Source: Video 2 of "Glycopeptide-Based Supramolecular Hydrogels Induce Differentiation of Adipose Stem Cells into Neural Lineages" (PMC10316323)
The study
The authors make supramolecular hydrogels from a short aromatic peptide carrying a sulfated sugar (Fmoc-FF-GlcN6S). Fibre assembly is started by heating and cooling (T method) or by diluting a DMSO solution with water (S method); culture medium then sets the gel. They culture cells on the gels without added differentiation factors and compare them with gels of the sugar-free peptide and with tissue culture plastic.

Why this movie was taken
It follows live cells on the S-method glycopeptide gel during 11 days; companion videos show the T-method gel, the sugar-free peptide gel and plastic. The caption says only "live cells"; the text indicates human adipose derived stem cells seeded on top of the gel. Single greyscale panel, apparently unstained transmitted light (contrast microscopy). The last frame is labelled 11 days; the first has no printed time. Frame interval and scale are not given, and it is unsure whether field and magnification stay constant.

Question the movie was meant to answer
How do the cells attach, what shapes do they take, and how are they distributed on this gel over time?

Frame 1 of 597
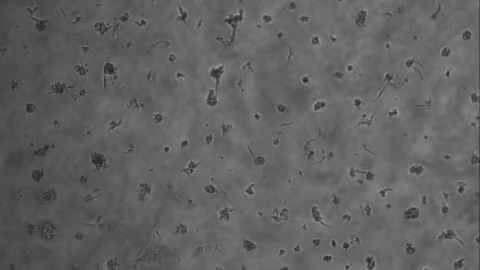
Human adipose-derived stem cells hold the glycopeptide gel only loosely here: most are rounded or gathered into small clumps, and only a minority have extended processes. The gel is a network of self-assembled Fmoc-diphenylalanine fibres that carry a sulfated glucosamine, a sugar resembling units of heparan sulfate. The peptide has no integrin-binding sequence, so cells probably grip adhesive proteins adsorbed from medium or secreted by themselves, perhaps helped by the sulfated sugar. On stiff plastic, these mesenchymal cells normally build focal adhesions and stress fibres and flatten into spindles. On soft or weakly adhesive substrates, cell-cell adhesion can outcompete spreading, and cells round up and aggregate. The movie tests which way this balance tips without added differentiation factors.

Here, single round cells lie among compact, lumpy clusters with several cell-sized bulges. Some clusters send out one long, thin process, and a few pairs are joined by a strand, which suggests local anchorage and possibly pulling between neighbours. A few thin, elongated cells have spread further. Some cells are blurred while neighbours are sharp, so the gel surface is probably uneven or some cells sit deeper. The time since seeding is not given, and viability cannot be judged without a stain.

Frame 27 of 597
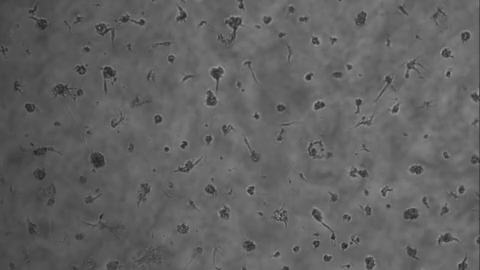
The cells are now pulling in two directions at once: clumps tighten through cell-cell contacts while individual cells strengthen their hold on the gel. One lumpy cluster smooths into a rounder, denser aggregate, and an open arc of cells closes towards a ring. A pair joined by a strand draws together as the strand shortens, which supports the earlier suggestion of pulling between neighbours. Probably cadherin contacts coupled to actomyosin drive this compaction, though neither is labelled here.

Meanwhile, several cells and small clumps send out longer processes: one elongated cluster extends a trailing strand with a swollen end, a flat clump grows fine extensions from both ends late in the interval, and a few single cells become spindle-shaped or branched. The gel therefore gives enough grip for local protrusion, but most cells stay near where they began and many remain round. Attachment is patchy, and neither spreading nor aggregation dominates yet.

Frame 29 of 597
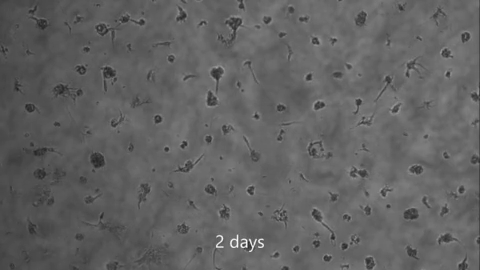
The culture changes little over this short interval, but the printed time now dates it: at 2 days, adipose-derived stem cells on this gel are still mostly round or clumped. Judged by the spacing of the day labels, frames are roughly 9 minutes apart, so the movie opened only about four hours earlier and the rounding is a persistent state, not a first moment of attachment. In the companion movie on culture plastic the cells are already thin spindles at the start, so this gel probably resists too little traction or offers too few adhesive sites for most of them to flatten.

Small protrusions still turn over. One spindle-shaped cell near the edge shortens into a compact, spiky form, and a faint, loosely spread group near the opposite edge rearranges, though it is out of focus. Larger aggregates, the open ring and the long strands hold their shape, so multicellular remodelling is slower than single-cell probing.

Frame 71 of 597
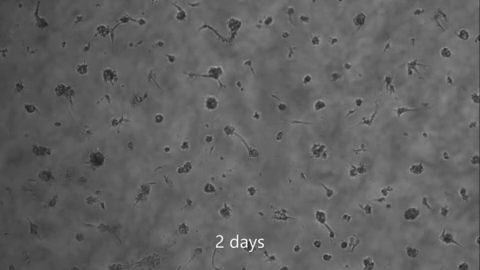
The stem cells are trading partners rather than spreading: over roughly six hours, contacts form and break while cell groups compact. The open ring fills in to become a lumpy cluster, and several elongated cells or clumps shorten into compact bodies. This fits contractile, cell-cell-adhesive groups on a surface that resists traction weakly, though neither force nor adhesion is measured.

One large pair changes partners. A free spindle beside the upper partner reaches towards it, touches it by mid-interval and stays docked as a sideways arm. The lower partner rounds into a smooth ball, then the bridge lets go at that partner's end and shrinks to a short foot on the upper one. Probably tension outlasted the junction with the rounding partner, so pulling does not always end in fusion. Elsewhere, a cell with a long process becomes linked to a small neighbouring clump, and a loose group beneath another cluster draws out into a long chain. A few single cells still elongate, so local anchorage persists, but compact forms remain the majority.

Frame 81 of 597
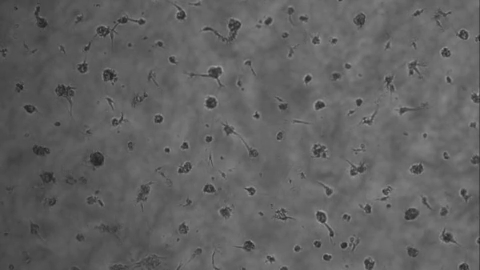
Over this short interval, about an hour and a half, the large aggregates hold their form while single cells and cluster edges keep testing the gel. In the long-bridged central pair, the upper partner gradually puts out several spiky processes on the side facing away from its neighbour, and the strand persists. New anchorage there could balance the pull of the bridge, though tension is not measured. Nearby, a small spindle lengthens, a compact cell becomes pointed on one side, and a small speck-like body has drawn out into a thin cell by the end.

Other cells go the opposite way: one cluster withdraws its upright process and becomes a more even clump. Protrusion and retraction therefore coexist, probably through local actin assembly and weakly held adhesions. Near the upper left, a cluster, a small cell and a lower clump now form an almost continuous chain.

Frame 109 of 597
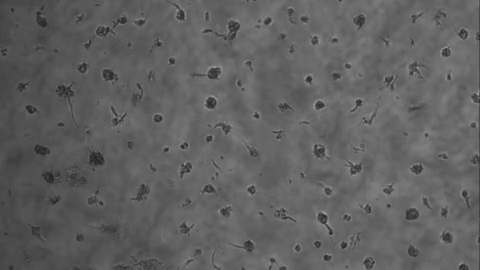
The cells' bridges are giving way while grip on the gel strengthens at some places, so traction and cell-cell tension are still being rebalanced. The long bridge of the central pair breaks late in the interval: the upper partner spreads sideways, and the lower keeps a tapering process aimed at its lost neighbour. The spiky processes I noted on the upper partner's far side may therefore have tipped the balance rather than merely countered the pull. The upper-left chain also separates.

New contacts form by migration. A small spindle travels to a nearby clump, touches it about midway through and stays attached, forming a V.

Aggregates remain active at their edges. One large, smooth ball sprouts fine spikes, and a trailing process on another cluster lengthens, whereas the three-armed central cluster loses an arm. Two faint bodies beside a lower-left clump become a broad, granular patch, probably spreading cells, though defocus or disintegration could look similar. Most aggregates stay compact, so local protrusion has not become general flattening.

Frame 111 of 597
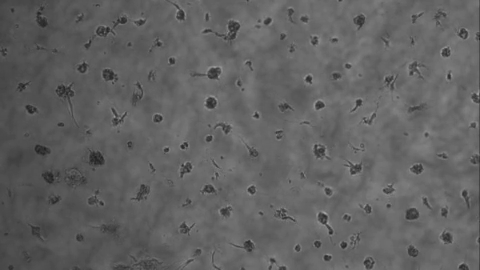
The aggregates hold still over these two frame steps, while single cells loosen their grip on the gel: thin processes fail faster than clumps remodel. Right of centre, above the large ball with a knobbed tail, a rounded cell seems to lose its long process. The process becomes beaded and discontinuous by the midpoint, leaving the cell body compact with a small remnant beside it. Probably contraction outpaced the turnover of adhesions at the tip, so the tail either tore or thinned to a thread too fine to see here. A spindle farther toward the upper right also shortens its body, and its leading strand becomes thin and beaded, consistent with retraction.

A small arched cell group near the centre folds into two stacked bodies, whereas a tiny trio near the right edge becomes more pointed. The lower partner of the broken central pair keeps its tapering process, so that process has its own anchorage. The granular patch at lower left now has a rounder outline, but spreading and disintegration remain equally possible.

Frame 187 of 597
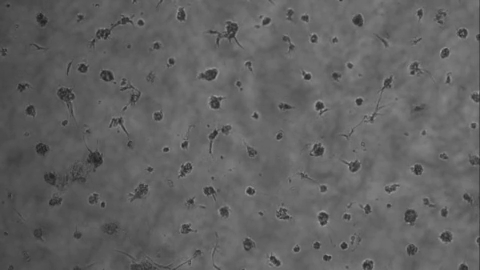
The stem cells are searching for partners with transient processes, while tail withdrawal returns several aggregates to compact forms. Left of centre, a V-shaped group lengthens one arm until it touches a hooked neighbour, loses that contact soon afterwards, then extends in the opposite direction to reach a small round cell. Reversible contact followed by a new protrusion suggests that local actin growth and weak adhesion, rather than a fixed polarity, set the direction. The rounded cell whose process had broken up regains a continuous one that grows out to a branched neighbour, so that loss was not final.

Some links last longer. Near the centre, a free spindle elongates, joins the arched group and remains as its tail. On the right, two elongated groups connect into a long chain that persists, whereas a bridge forms and breaks between two clusters lower down. At lower left, the granular patch stretches between two clumps until it joins them. It holds together throughout, which favours loosely spread cells over disintegration.

The knob-tailed ball draws in its tail early. The upper partner of the former large pair pulls in the spindle that had docked on it until only a lobe remains, probably by actomyosin contraction. The top central cluster sprouts a new long process late. The gel thus supports repeated anchorage, but most bodies remain rounded or clumped.

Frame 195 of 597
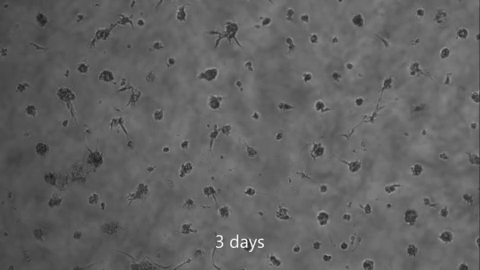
The stem cells are mostly letting go: over this short interval several single cells withdraw their processes and become compact, while one clump gains a neighbour. Below the centre, a clump steadily lengthens a straight process until it reaches the cluster beneath it, probably by actin-driven growth over enough local grip. Left of centre, a small cell loses its thin upright process almost at once, and an upper-left spindle shortens into a small body. Right of centre, the strand between a branched cell and a round neighbour shortens and parts. Abrupt loss beside gradual extension fits weak tip adhesions failing under contraction. The long right-hand chain and the V-shaped group's link persist, so some attachments are more durable.

The "3 days" label now appears. About a day after the 2-day label, rounded and clumped forms still dominate, so most cells have not moved on to spreading.

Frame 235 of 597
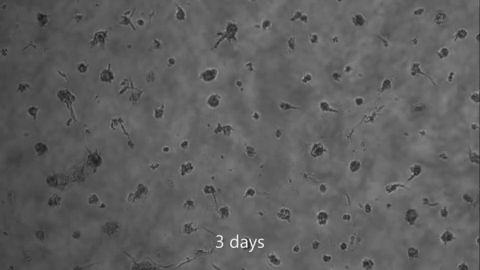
The stem cells are rebalancing anchorage: longer multicellular links give way and recoil into compact bodies, while other cells put out single, one-sided tails. The right-hand chain I called durable now appears to part, as its upper clump draws together and leaves the lower branched cell stretched on the gel. Near the centre, an upright cell withdraws and rounds against its neighbour, the top cluster loses several arms, and a ball to the right loses its process and becomes smooth. Contraction probably outlasts weak tip adhesions, and cell-cell contacts then keep the groups compact.

Meanwhile, two cells right of centre become teardrop-shaped, a small compact cell at left stretches into a spindle, and a clump at lower right sends a process towards an elongating neighbour. The long-tailed cluster at left extends its tail almost to the thin process rising from the clump below. The gel thus still allows local grip and polarisation, without general flattening.

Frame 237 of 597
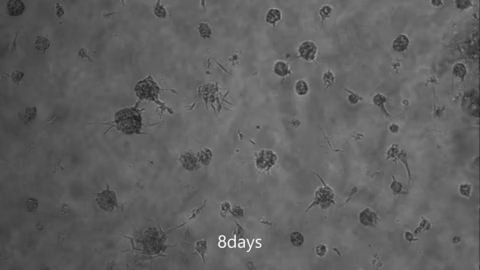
The stem cells have shifted towards fewer, larger multicellular aggregates. The movie cuts straight from 3 to 8 days, so about four to five days are unrecorded and no group can be traced across the gap. Nothing fixed shows whether the field or scale stayed the same, but small spindles and compact cells remain beside dense spheroids much larger than most day-3 clumps. If the scale is unchanged, the five biggest bodies cover roughly 1.7 times the area of their day-3 counterparts. Coalescence of neighbouring clumps probably contributed, since two large spheroids are still joined by strands; proliferation, or loss of poorly anchored cells, could also have done so.

Several spheroids now radiate fine spikes and elongated cells onto the gel. Cell-cell cohesion probably holds the core while peripheral cells grip adhesive proteins, perhaps matrix they secreted. At the first day-8 step, most bodies hold their shape, but a large granular mass at the right edge becomes more prominent, through movement or refocusing.

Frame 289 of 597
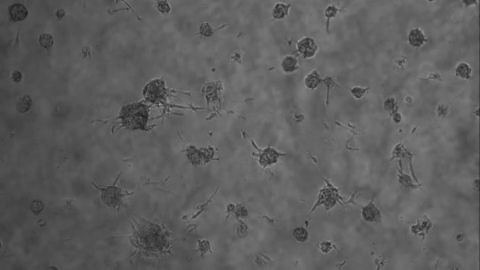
The spheroids are drawing closer to their neighbours while anchoring more firmly through their outer cells. The gap between the two large linked spheroids narrows. Two separate balls above centre close about a quarter of the distance between their middles, with short spikes facing each other, and the lobes of the central doublet press together. Contraction of the cells that bridge these gaps probably hauls the cores in.

Peripheral grip grows at the same time. The linked spheroids lengthen several thin, roughly parallel processes towards a neighbouring fan-like cluster, and these persist. The central doublet sprouts spikes at both ends, the spheroid beside it extends a long arm, and two lower-left aggregates become more spiky. Below the centre-right, a branched aggregate reaches the adjacent clump with a strand; farther right, a tailed cell shortens against a small ball, and two loose bodies gather into one lumpy cluster. Not every link lasts: the elongated group beside the lowest large spheroid separates from it.

The granular mass I noted at the right edge was a drifting body, not refocusing: it crosses the field and leaves. It may be loose gel or detached cells; the attached aggregates mostly stay in place as it passes.

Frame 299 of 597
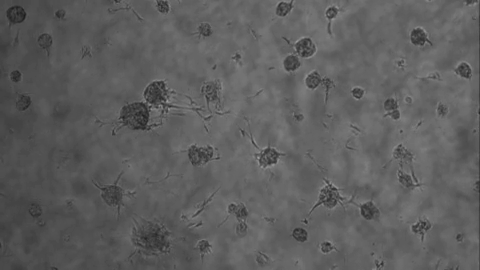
The spheroids pull closer together while their edge cells redistribute grip, extending at some sites and letting go at others. The two large linked spheroids fan out their once-parallel processes, and one now bends away beneath the neighbouring fan-like cluster; individual elongated cells are probably steering along the gel while still attached to the mass. The spiky lower-left aggregate gradually lengthens its downward process and keeps its other arms, which suggests several independent anchorage points.

Release is just as local. A small cluster above the linked spheroids loses its long arm early and keeps only short spikes, and a pointed body right of centre draws in its tips and becomes a smooth ball. In the far-right pair joined by two strands, one strand thins while the other holds, and the upper partner points a process outward. Weak adhesions yielding to actomyosin contraction would explain this, though neither is labelled. No large spheroid disperses. Instead, the cleft of the central doublet becomes shallower and the two balls above centre close much of their remaining gap, so cohesion gains while peripheral attachments come and go.

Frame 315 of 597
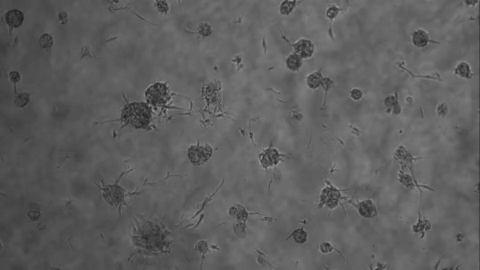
The spheroids are swapping long, tense anchors for new contacts elsewhere, and some peripheral cells may be leaving. The large spiky aggregate right of centre loses its long lower-left arm about midway and rounds up, leaving a small remnant beside a ball that later sprouts its own processes; its bridge to the right-hand neighbour survives. The central spiky cluster also loses its long upper arms, and small, thin bodies remain where they lay. These could be cells that crawled off or torn-off tips. The central doublet withdraws most of its side spikes.

New links form by gradual extension. The spiky lower-left aggregate lengthens an arm until it meets, or nearly meets, a branched cell alongside, and two small balls at the far left become joined by a strand. The lower linked spheroid raises a new spike late, even as the fan of processes on its partner's side thins.

The cores themselves are coming together. The two balls above centre meet by the end, and the flanks of the large linked spheroids reach each other. Remodelling is therefore no longer confined to the periphery: contact between cores now lets cell-cell adhesion take over from the strands.

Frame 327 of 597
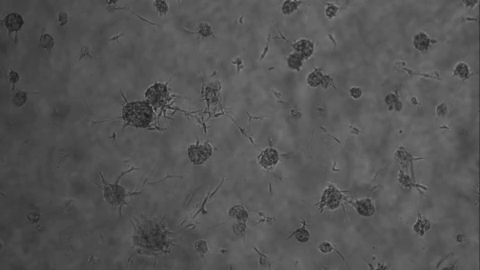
The spheroids are rounding up as they lose tails and join neighbours, and some of what they leave behind looks like living cells rather than torn tips. Near the top, right of centre, a cluster's long tail parts, leaving a separate spindle on the gel while the cluster becomes compact. Small bodies lying between the spheroids also stretch into spindles or become branched, which favours the crawling-off explanation I raised earlier, although some may still be inert fragments. These cells probably let go of their neighbours while keeping grip on the gel.

The central doublet is now a single heart-shaped body with only a shallow notch where its cleft was, so its two lobes are fusing. The two balls above centre begin to overlap.

The newly formed strand between the two far-left balls is already lost, and the central spiky cluster and a doublet above it draw in more processes. Other contacts strengthen: processes from the linked spheroids and the fan-like cluster beside them form a more continuous network, and a lower ball reaches the small body above it. The spiky lower-left aggregate keeps its arms, so release remains local.

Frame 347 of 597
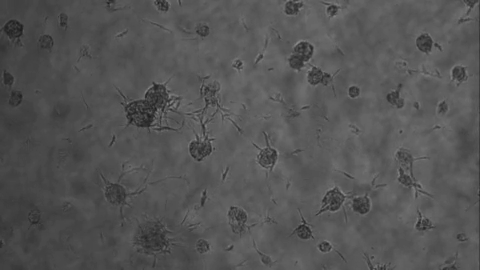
The spheroids are connecting to one another through chains of elongated cells, but only some of these links survive the tension. Early in the interval, the fan-like cluster's downward process meets spikes rising from the heart-shaped spheroid beneath it, the former central doublet. The junction holds to the end, probably stabilised by cell-cell adhesion. A second chain extends from the cluster almost to the central spiky spheroid, then shortens late as that spheroid raises long new spikes.

Below them, a long branched strand thins in the middle and parts into two compact spindles, one at each end. It was therefore probably two linked cells rather than one cell with a long arm; no mitotic rounding precedes the split, so division is less likely.

Cohesion also advances: the large linked spheroids now share a broad contact, the two balls above centre sink further into each other, and the two lobes of the doublet below centre gather into one lumpy body. The spiky aggregate right of centre has rebuilt a lower-left arm after losing one, so detachment does not end its ability to grip the gel.

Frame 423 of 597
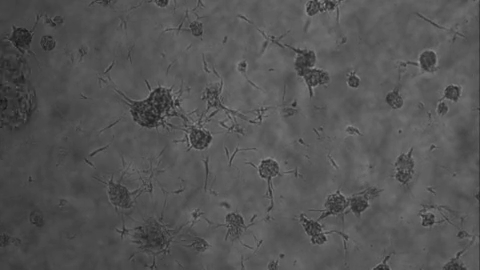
By day 9, the spheroids are fusing as well as linking. The two large linked spheroids broaden their contact into one continuous mass, and the sharp cleft on one flank fills into a shallow saddle, although the outline stays two-lobed. Probably contact-driven cohesion and cortical tension reduce the exposed surface. Elsewhere, mesenchymal stem cell spheroids fuse more slowly than surface tension alone predicts, perhaps because they remodel matrix [PMC7387529]. The two balls above centre merge into one body and touch the tailed cluster below, making the upper-central doublet. The spheroid below the fan-like cluster becomes round and shifts towards its neighbours, so their shared chains may be hauling it in. A tailed aggregate at lower right of centre meets the ball beside it early and stays joined as one lumpy body.

The central spiky spheroid withdraws its upper spikes, then steadily builds a long downward tail, showing that its anchorage can be redirected. Nearby, a short spindle separates from a compact body and stretches into a long, thin cell; separation or division could explain this. The upper-central doublet also sends a long chain outward.

A granular mass drifts past the far-left balls without carrying them off, so they are attached. From the day labels, this interval lasts roughly 13 to 14 hours.

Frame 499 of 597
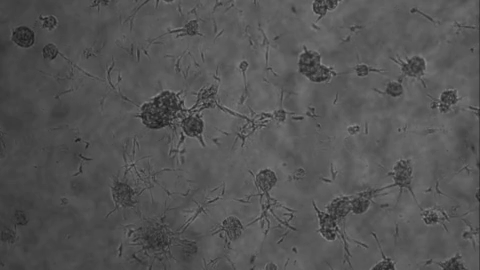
The spheroids are now exchanging cells with the gel in both directions. The central spheroid's single downward tail thickens, becomes beaded, then fans into a branched tree of elongated cells in the second half of the interval. So the tail was more than an anchor: cells are probably streaming out along it, although nearby spindles may also have joined. Meanwhile, a free spindle climbs steadily to the spheroid beneath the fan-like cluster and docks as a stub. That spheroid briefly sends a long process sideways, loses it, and ends almost against the large fused mass, which supports my suggestion of hauling.

Elsewhere, the lower-right aggregates close into one lumpy chain and gain a taut-looking strand to the clump above. The upper-central doublet loses its long chain and compacts, while a far-left ball withdraws its spikes and its neighbour becomes linked by thin cells to the fused mass. Cohesion still holds the cores, but the gel increasingly supports elongated cells between them, perhaps on matrix they have deposited.

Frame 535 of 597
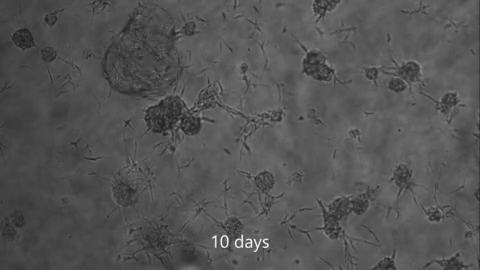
At 10 days, the stem-cell aggregates are breaking long links and rebuilding grip with short, branched outposts. The far-left ball loses its chain of thin cells to the fused mass, and the lower-right chain loses the taut strand I noted, then pushes a branched arm to the other side. Tension probably outlasts the weakest junction, freeing cells to anchor elsewhere.

Cells also leave: a process on the left flank of the fused mass thickens, curls onto the tip of a free spindle, then lets go of the mass and ends as a star-shaped cell beside it. This supports emigration, although it could be a cell that had docked only briefly, and the spindle may have helped draw it off. The central spheroid's branched tree shrinks, leaving some spindles apart, so that outgrowth was not a stable anchor.

Pulling still gathers neighbours. The small ball right of the upper-central doublet loses its link to it and moves steadily towards the spiky cluster, probably hauled by its surviving contact. The spheroid beside the fused mass now appears to touch it.

A large granular body drifts through at least twice, leaving most aggregates in place, so they are firmly held.

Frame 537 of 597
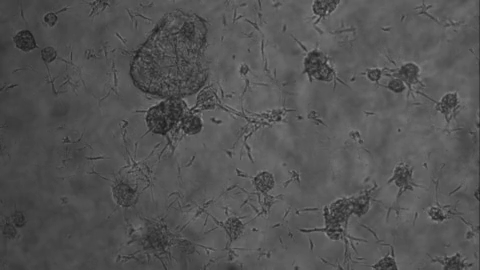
The aggregates keep their cores while cells around them redistribute, but nearly all the change comes in the first step and almost none in the second. An unrecorded gap probably lies there, so I cannot give rates.

At the fused mass, the neighbouring spheroid's sideways process has been replaced by a short, separate body, consistent with another cell leaving. The star-shaped emigrant is no longer where it was; it may have moved, joined the thin chain now nearby, or changed shape. The lower-right chain has swapped its branched arm for two straighter, roughly parallel arms, and its lobes look more continuous, so outer grip was rebuilt as cohesion advanced. The strand from the spiky aggregate to its right towards the ball below is lost.

The granular body now borders the fused mass and holds that position through the second step. A small ball that was beside it shows through it, so the body probably floats above the attached cells; contact with the fused mass may be only overlap.

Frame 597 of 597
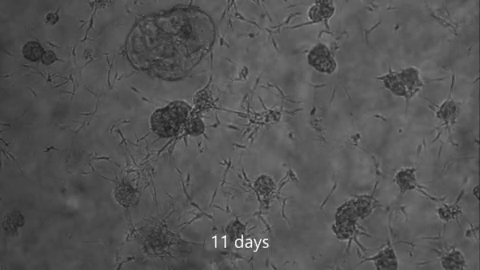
By 11 days, fusion is the main event: stem-cell aggregates merge into fewer, smoother bodies while elongated cells go on linking and parting on the gel between them. The spiky cluster at upper right draws its two small balls in and becomes one lumpy mass by mid-interval. The two far-left balls also meet, the larger shifting towards the smaller. Actomyosin contraction across short contacts, then cadherin adhesion, would explain both, though neither is labelled.

Compaction costs outer grip: the upper-central doublet loses most of its spikes, and the lower-right chain loses both parallel arms and curls into a crescent. Below the fused mass, spindles instead line up late into a new chain reaching the branched cells.

The granular body turns, rounds and pulls clear of the fused mass, confirming overlap without firm adhesion.

So this gel supports anchored spheroids alongside motile, elongated cells, not a spread monolayer. Shape alone cannot show differentiation.

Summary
Adipose-derived stem cells on this gel balance cell-cell cohesion, which gathers them into compact bodies, against local grip, which lets edge cells extend and crawl. Actomyosin contraction and cadherin adhesion probably drive the gathering; neither is labelled. In the unlabelled opening, about four hours before the 2-day label, and through days 2 to 3 (frames 1–235), most cells were single and round or in small clumps. Thin processes joined neighbours, then shortened, broke or recoiled, and only a minority of cells became spindles. After a cut of about four to five days, day 8 (frames 236–237) shows much larger spheroids, some with spiky edges; how they formed is unrecorded. During day 8 neighbouring cores moved together: a doublet fused into one body, two separate balls met, and the large linked pair closed its gap (frames 237–347), joining into one still two-lobed mass by day 9 (frame 423). Meanwhile peripheral processes turned over, chains of elongated cells linked spheroids, and some cells left or joined. More aggregates merged between days 10 and 11. At day 11, anchored spheroids sit among many elongated, branched cells.

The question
The movie answers this partly. Attachment is local and reversible: processes grip, slip and re-form (frames 71–235), yet by days 8 to 11 most aggregates hold their place while loose material drifts past. Shapes progress from round cells, small clumps and a few spindles (frames 1, 109) to spiky spheroids (frames 237, 347), then spheroids plus abundant elongated, branched cells (frame 597). Distribution changes from many small, scattered bodies to fewer, larger ones linked by chains, without a spread monolayer; within the later field, a rough count of compact bodies falls by about a third from day 8 to day 11. The companion movies differ: cells on plastic are spindles from the start and form a confluent sheet, those on the T-method gel include many elongated, spread cells, and those on the sugar-free peptide gel stay mostly as small, dot-like bodies. Initial attachment, days 4 to 7, probably some hours within day 10 (cut at frames 535–536) and the adhesion molecules are missing. The field or scale may change at the day-3 to day-8 cut, so size and number comparisons across it are insecure. Viability and differentiation cannot be judged.

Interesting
1. Free elongated cells between spheroids become more abundant, roughly doubling in a rough count, mostly between days 9 and 10 (frames 423, 499, 597). Deposited matrix may improve grip. The increase is clear in this field; the cause is uncertain, since emigration, division and late attachment could all contribute. Nuclear tracking, EdU and fibronectin staining, with matrix secretion blocked, would separate these.

2. Bridges sometimes break (frames 29–109) and sometimes partners draw steadily together and fuse (frames 237–347, 537–597). The outcome may depend on whether cell-cell junctions or gel adhesions fail first. Mesenchymal stem cells in spheroids are reported to lower integrin-based and raise cadherin-based adhesion [PMC5431137], which would favour fusion in the larger bodies. The events are clear; the mechanics are a guess. Traction microscopy, laser cutting and mild blebbistatin or cadherin blockade would test it.

3. A large rounded body with a sharp rim and uneven interior floats above the attached cells (frame 597). It could be a detached cell sheet rolled into a hollow ball, or a gel fragment carrying cells. I am confident it is loosely held, but not what it is. Confocal sections with nuclear, actin and viability stains would show.

